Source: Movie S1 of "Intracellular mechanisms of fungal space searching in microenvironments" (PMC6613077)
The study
The authors grow the filamentous fungus Neurospora crassa on agar and in transparent PDMS microfluidic structures, and use live laser-scanning confocal imaging to ask how the inside of a growing hypha behaves in open and in constraining spaces.

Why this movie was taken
It belongs to the baseline description of growth without constraining obstacles, against which constrained growth is compared. Whether this hypha is on agar or in a large, nonconstraining PDMS chamber is not certain. The strain carries GFP-tagged microtubules (green). Red is most likely the dye FM4-64, used in the study as a marker for the Spitzenkörper, an assembly of vesicles in the hyphal tip. Single panel, both colours overlaid; 153 frames. Scale bar 5 µm. The frame interval is not stated and no clock is printed.

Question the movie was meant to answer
Where in the hypha is the Spitzenkörper during unobstructed growth, and does its position change over time?

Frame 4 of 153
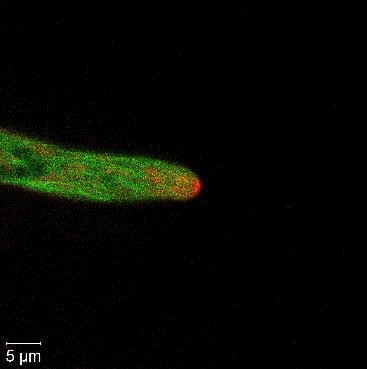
This is the tip compartment of a Neurospora crassa hypha, a tube that lengthens by adding membrane and wall almost entirely at its apex. From other work, microtubule motors carry secretory vesicles forward, the vesicles gather in the Spitzenkörper, and actin-dependent delivery passes them to the apical membrane. Because the Spitzenkörper acts as a local supply centre, its position sets where the wall expands and so which way the hypha heads. The movie asks whether it holds that position when nothing obstructs growth.

The cell is polarized, with the organization expected of a growing tip, though one frame cannot show elongation. FM4-64, the probable membrane dye, concentrates in a compact cap 1–2 µm across at the extreme apex, close to the long axis of a tapered hypha about 7 µm wide, so the Spitzenkörper appears centred. Fainter dye just behind it probably marks vesicles and other endomembranes. GFP-tubulin fills the shaft, with a lengthwise strand along one flank that is probably bundled microtubules, and it weakens in the last few micrometres, where vesicles seem to dominate. Dim rounded areas farther back are probably nuclei or vacuoles that exclude tubulin.

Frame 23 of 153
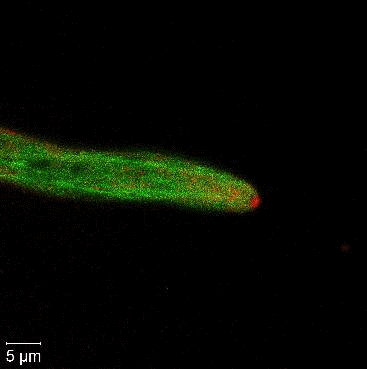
The hypha is elongating by tip growth, and the Spitzenkörper travels with the apex. The tip advances about 9 µm over these 19 frames, at a nearly steady rate of roughly 0.46 µm per frame, while the shaft more than about 15 µm back keeps its outline. That fits new wall being added at the apex rather than the whole cell sliding forward. The FM4-64 cap never detaches, so vesicle supply has probably kept pace with fusion.

Just behind the dome the young shaft is still widening, from about 6 to 7 µm at one fixed place as the tip moves on. The wall there has probably not fully set, which would account for the hypha's taper, although a small tilt of the tip relative to the focal plane could add to it.

The Spitzenkörper's lateral position is less fixed. It is near the middle of the dome at frame 16, then sits about 0.7 µm toward one flank by frames 18–20 and stays partly offset, while the tip's path slopes more to that same side. This fits off-centre vesicle delivery steering growth, but the order of cause and effect is unresolved.

GFP-tubulin strands, probably bundled microtubules, now run lengthwise through the newly formed shaft, so the cytoskeleton has extended with the tip.

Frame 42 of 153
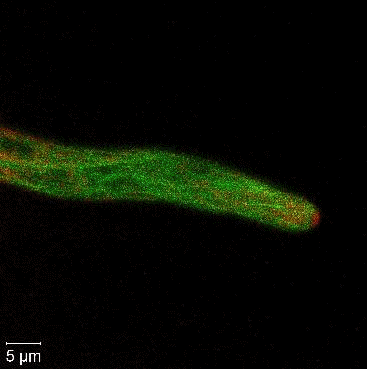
The hypha keeps extending at an almost unchanged rate, adding another 9 µm or so in 19 frames, and the Spitzenkörper stays against the apical membrane throughout. Its FM4-64 signal dims by about a quarter, continuing an earlier decline, but growth does not slow, so dye bleaching or dilution is likelier than a shrinking vesicle pool.

The Spitzenkörper's offset looks temporary. It stays toward the inner flank of the curve to about frame 29 while the tip bends that way, then drifts back toward the middle of the dome over roughly frames 30–38. The heading holds until about frame 37 and then swings back by some 5–8°. This fits small lateral movements of the supply centre steering growth around a mean course, though the shift is well under 1 µm and does not prove cause.

A broader FM4-64 cloud follows within a few micrometres of the apex, probably vesicles and endosomes. GFP-tubulin strands reach into this zone at times, and the long flank bundle seen at frame 23 is no longer distinct by frame 42. The microtubules have probably been remodelled or moved out of the focal plane, without any visible interruption to growth.

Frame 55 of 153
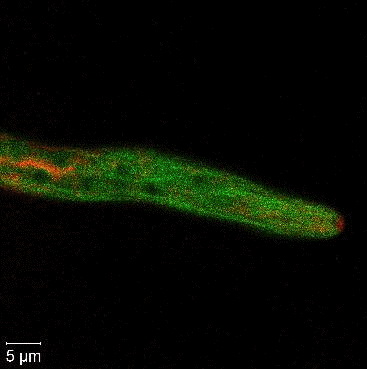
The hypha keeps growing from its apex at about the same pace, roughly 0.45 µm per frame, and the Spitzenkörper stays against the apical membrane near the middle of the dome. The tip seems to fall back between frames 54 and 55, but the bend in the shaft shifts with it, so this is a change of field position rather than retraction. The new growth continues the straighter heading, which fits a centred vesicle supply, although the cap's small changes in shape are too slight to interpret.

The clearest change lies almost 40 µm behind the apex, where a bright, kinked FM4-64-labelled strand enters from the rear at about frame 43 and moves tipward at close to 0.5 µm per frame. That is the pace of the tip itself, so the strand holds a nearly constant distance from the apex. It is probably a tubular vacuole or another elongated endomembrane. In other Neurospora hyphae, prevacuolar compartments hold their place behind the advancing tip by riding the bulk flow of cytoplasm (PMC10124863), and such flow is a simple explanation here, though these frames cannot exclude pulling along microtubules. Dark, tubulin-excluding bodies beside it also move forward, so the rear cytoplasm as a whole is probably following the apex.

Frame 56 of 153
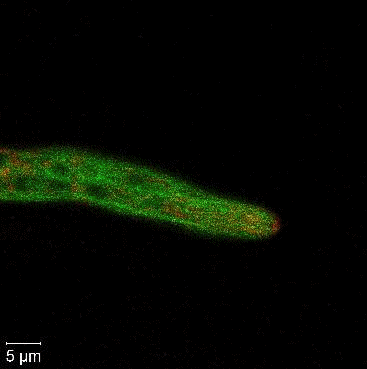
The growing tip shows no resolvable biological change over this single interval. The apex seems to drop back about 9 µm, but the bend in the shaft shifts by nearly the same distance, so the field was moved to keep the tip in view and the hypha did not retract. One frame of growth at the earlier rate, about 0.5 µm, is too small to separate from that shift.

The Spitzenkörper is still pressed against the apical membrane near the middle of the dome, and the tip keeps its shape and heading, so the growth machinery probably remains polarized. The FM4-64 cloud a few micrometres behind it also persists, which fits a standing pool of vesicles and endosomes, while its altered texture is within noise. The kinked endomembrane strand has largely left the field, so its tipward movement can no longer be followed.

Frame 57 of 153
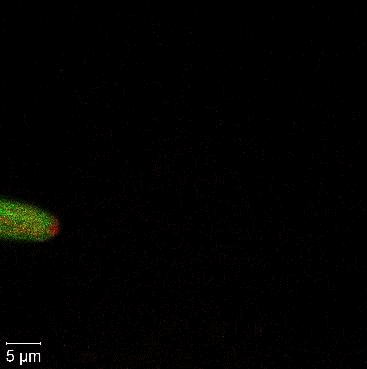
The hypha most likely just keeps growing, with its tip organization intact. The roughly 30 µm jump of the apex toward the rear cannot be retraction in one frame, because the tip keeps its taper, width and heading; the field was probably moved again to give the hypha room to advance. With only about 8 µm of cell left in view and no bend in the shaft as a landmark, this interval's elongation cannot be measured.

The Spitzenkörper remains against the apical membrane as a compact FM4-64 body just over 1 µm across. It looks denser and perhaps half a micrometre toward the inner flank of the earlier bend, but one frame cannot separate a real sideways move from noise or a small focus change. If the offset persists, the tip would be expected to veer that way. FM4-64-labelled endomembranes still mix with GFP-tubulin signal just behind the apex, so the probable vesicle supply zone is also intact.

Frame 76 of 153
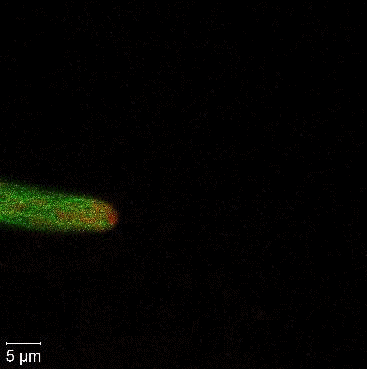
The hypha keeps elongating at an almost constant rate and the Spitzenkörper stays at the apex, so vesicle delivery and wall expansion probably remain balanced. After a small sideways field shift before frame 60, the shaft outline holds its place while the tip adds about 7 µm by frame 76, roughly 0.45 µm per frame.

The Spitzenkörper crosses the dome and returns. The offset seen at frame 57 is gone by about frame 59, and at frames 63–66 the FM4-64 cap sits up to about 0.6 µm toward the opposite flank, the outer side of the earlier bend. The tip's path swings about 10° to that outer side over the same frames. By frames 67–68 the cap is central again, and the path comes back over the next several frames. By frames 73–75 the cap lies slightly toward the inner flank as the heading tilts that way. A reversed offset paired with a reversed turn fits vesicle-supply steering better than earlier one-sided shifts did, but the two happen too close together to say which leads.

At frame 76 the cap looks more diffuse and the dome blunter, perhaps from vesicle redistribution or a focus change. Behind it, the FM4-64 cloud still fills the last 5 µm or so. GFP-tubulin strands appear and fade between frames along the new shaft, probably as microtubules remodel or cross the focal plane, without any visible slowing of growth.

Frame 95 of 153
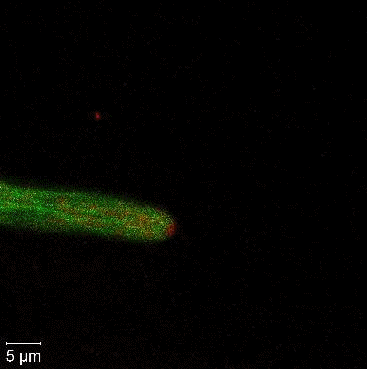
The hypha keeps extending steadily, about 8.5 µm in 19 frames (roughly 0.45 µm per frame), while the older shaft stays in place. The diffuse FM4-64 cap and blunt dome of frame 76 were transient: by frame 78 the Spitzenkörper is again a compact body about 1 µm across, pressed against the apical membrane. With no slowing around that change, a focus shift or brief vesicle redistribution is more likely than real disassembly.

The Spitzenkörper still wavers laterally. It sits about 0.4 µm toward the inner flank of the earlier bend at frames 79–82, lies nearer the middle of the dome by frames 87–93, and is briefly offset again at frames 94–96. The heading changes by no more than a few degrees through the first of these shifts, so offsets this small and short need not produce a visible turn, and measuring noise is about half their size.

GFP-tubulin strands are clearest around frames 85–92, running lengthwise to within a few micrometres of the apex. These probable microtubule tracks still feed the FM4-64-rich subapical zone, presumably helping sustain vesicle supply.

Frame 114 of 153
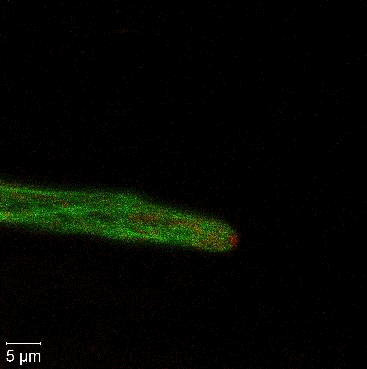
The hypha widens behind its tip and bulges slightly on one flank while the apex keeps growing. At one fixed place on the shaft the diameter rises from about 5.7 to 7 µm during this interval, more on the flank away from the side the tip is veering toward. There a low shoulder becomes distinct about 12 µm behind the tip by frame 108, rising about 0.6 µm above the neighbouring outline. Most of this looks like the ordinary widening of young shaft, with extra local expansion of the wall at the shoulder. Because the shoulder stays in place and the rest of the image does not change in brightness as it forms, a focus change is a poor explanation. It could be a nascent branch, but no FM4-64 body comparable to the apical cap marks it.

The main tip is unaffected, adding about 9 µm at its earlier rate. The Spitzenkörper stays compact at the apex, on average slightly toward the flank the tip veers to from about frame 107, so the bulge has not visibly drawn vesicle supply away.

GFP-tubulin strands grow sharper along the shaft around frames 101–105 and again by frame 114, when darker ovals between them probably mark tubulin-excluding nuclei or vacuoles following the advancing tip.

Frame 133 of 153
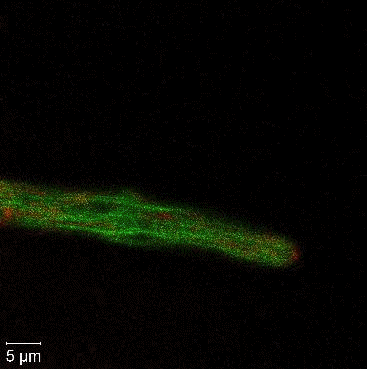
The hypha keeps growing at its earlier pace, about 9 µm in 19 frames, and the Spitzenkörper remains against the apical membrane. The FM4-64 body lies on average slightly toward the flank opposite the shoulder through about frame 125, most clearly at frames 116–118, while the tip veers that way. It is near the middle of the dome by about frame 128 as the path straightens by roughly 6°. This is another small offset accompanying a turn, consistent with vesicle-supply steering, though close to measuring noise and without a clear order of cause and effect.

The suspected branch has not developed. The shoulder stays at its fixed place as the apex moves to about 24 µm beyond it, rises only to about 0.9 µm and still has no FM4-64 cap. The shaft there has widened on both flanks to nearly 8 µm, so the shoulder now looks like a lasting local swelling left as the young wall expanded and set, rather than a new growing tip.

From frame 127, GFP-tubulin strands run past dark, tubulin-excluding ovals there, probably microtubules deflected around nuclei or vacuoles; overall brightness and background change at about the same time, so their greater clarity may not be a real increase. At frame 130 one strand curves toward the FM4-64-rich tip zone, a probable track for vesicle supply.

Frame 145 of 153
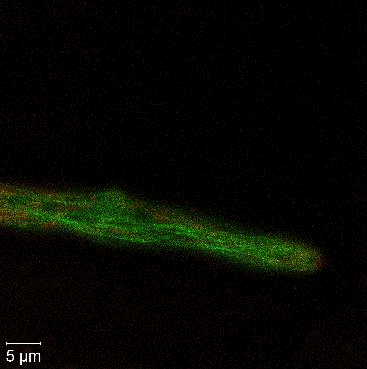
The hypha keeps extending at its usual rate: measured from the fixed shoulder, the apex gains about 5.5 µm in 12 frames. The small drop-back at frame 145 carries the shoulder with it, so the field moved and the tip did not retract. The Spitzenkörper remains a compact FM4-64 body against the apical membrane in most frames, close to the middle of the dome. Its fainter, less distinct signal at frame 143 is brief and brings no visible slowing. The heading wanders by only about 5°, so near-central vesicle delivery again accompanies nearly straight growth.

GFP-tubulin strands gather along the middle of the shaft from about frame 141, reaching within several micrometres of the apex, while FM4-64 patches lie beside them on the shoulder side. These probable microtubule bundles could carry vesicles forward, though no transport is resolved.

The shoulder looks sharper at frame 145 mainly because tubulin now fills it. Its height, about 1 µm, has not changed, and it still has no FM4-64 cap, so the cytoskeleton inside an existing bulge has probably rearranged and nothing shows that a branch has started.

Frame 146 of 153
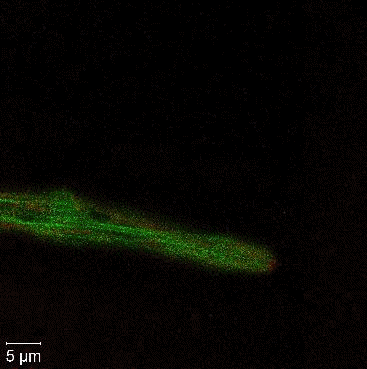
The hypha keeps its polarized growth state across this single interval. The apex appears to drop back nearly 7 µm, but the shaft and its shoulder move back by the same distance within error, so the field was moved again and the tip did not retract. One frame of growth at the usual rate, under 0.5 µm, is too small to separate from that shift.

The Spitzenkörper is still a compact FM4-64 body against the apical membrane. It lies slightly toward the flank opposite the shoulder in this frame, within the usual scatter, and the heading is unchanged, so near-central vesicle delivery probably continues.

GFP-tubulin strands, probably microtubule bundles, still run along the middle of the shaft past the shoulder and a dark, tubulin-excluding body beside it. The shoulder keeps its height of about 1 µm across the field move and stays tubulin-filled, which supports a real local bulge of the wall, but it has no FM4-64 cap to show that a branch has begun.

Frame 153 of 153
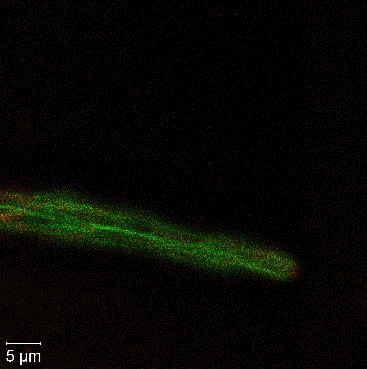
The hypha ends the movie still growing by polarized tip extension. With the shaft holding its place, the apex gains about 3 µm in 7 frames, roughly 0.45 µm per frame, close to the rate seen throughout. The Spitzenkörper stays against the apical membrane near the middle of the dome and the heading changes by only about 3°. Its FM4-64 signal is faintest from about frame 151, the end of a gradual decline to roughly a quarter of its starting brightness. Growth has not slowed, so bleaching or dilution of the dye is likelier than loss of the vesicle pool.

GFP-tubulin strands remain prominent. By frame 153 one runs to within about 3 µm of the apex on the flank opposite the shoulder, a probable microtubule track into the vesicle supply zone.

The shoulder keeps its place and its height of about 1 µm to the last frame. Only the tubulin inside it changes, thinning from about frame 149, which makes it look softer. It has stayed a low bulge without an FM4-64 cap while the main tip grew on, so a lasting local swelling of the wall fits better than branching.

Across the movie, then, the Spitzenkörper keeps its apical, near-axial position, with only brief submicrometre offsets to either flank that sometimes accompany gentle turns.

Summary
The hypha grows by polarized tip extension. From other work, microtubule motors bring secretory vesicles forward, the Spitzenkörper gathers them, and actin-dependent delivery adds membrane and wall at the apex. Here the hypha extends at about 0.45 µm per frame in nearly every measurable interval; no clock allows conversion to time. Apparent drop-backs around frames 55–57 and 145–146 are field moves, not retraction.

The FM4-64 cap, probably the Spitzenkörper, stays at the apex from frame 4 to frame 153, shifting sideways briefly to either flank. Its signal fades gradually to about a quarter without any slowing, so bleaching or dilution is likelier than vesicle loss. Behind the tip, young shaft widens from about 5 µm to 6–8 µm, and GFP-tubulin strands repeatedly extend into it. A shoulder distinct from frame 108 rises to about 1 µm, stays to the last frame and never becomes a branch.

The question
The movie answers this partly. The apical position is clear: the FM4-64 cap lies against the apical membrane near the hyphal axis at frames 4, 55 and 153, travelling with the tip. Laterally, it is not perfectly fixed. The clearest offsets are about 0.7 µm toward one flank at frames 18–20, persisting in part to about frame 29, and up to about 0.6 µm toward the other at frames 63–66; smaller ones at 79–82 and 114–120 are near the measuring noise of about 0.2 µm. The cap returns toward the middle each time. One hypha and one optical plane cannot show whether offsets precede turns or how typical they are. The marker's identity is inferred: it has no consistent plasma-membrane outline, unlike FM4-64 in the study's Movie S7.

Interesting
First, the two largest Spitzenkörper offsets, to opposite flanks, accompany turns to those same sides (frames 18–29 and 63–66). Vesicle supply may steer growth even without obstacles, but offsets do not clearly come first, and a bend in the shaft could itself make the cap look off-axis. Confidence is moderate for the association, low for cause. Fast volumetric imaging could test whether offsets lead heading changes, and optical-trap displacement could test cause.

Second, a kinked FM4-64-labelled strand almost 40 µm behind the apex moves tipward at the tip's own pace in frames 43–54. It may be a tubular vacuole carried by bulk flow, as described for Neurospora prevacuolar compartments (PMC10124863). The movement is fairly certain, but its identity and driver are not. A vacuolar marker, flow tracers and low-dose microtubule depolymerization would help separate flow from motor transport.

Third, the shaft keeps widening for some 15 µm behind the dome, and at one place it leaves a lasting one-sided shoulder. Young wall may stay extensible until it stiffens, so an uneven patch would be preserved; confidence is fairly high for the swelling, low for the mechanism. Wall-stain pulse labelling with z-stacks would test it. By contrast, the apparent late gain in GFP-tubulin strands coincides with a change in image brightness near frame 126 and is not secure.

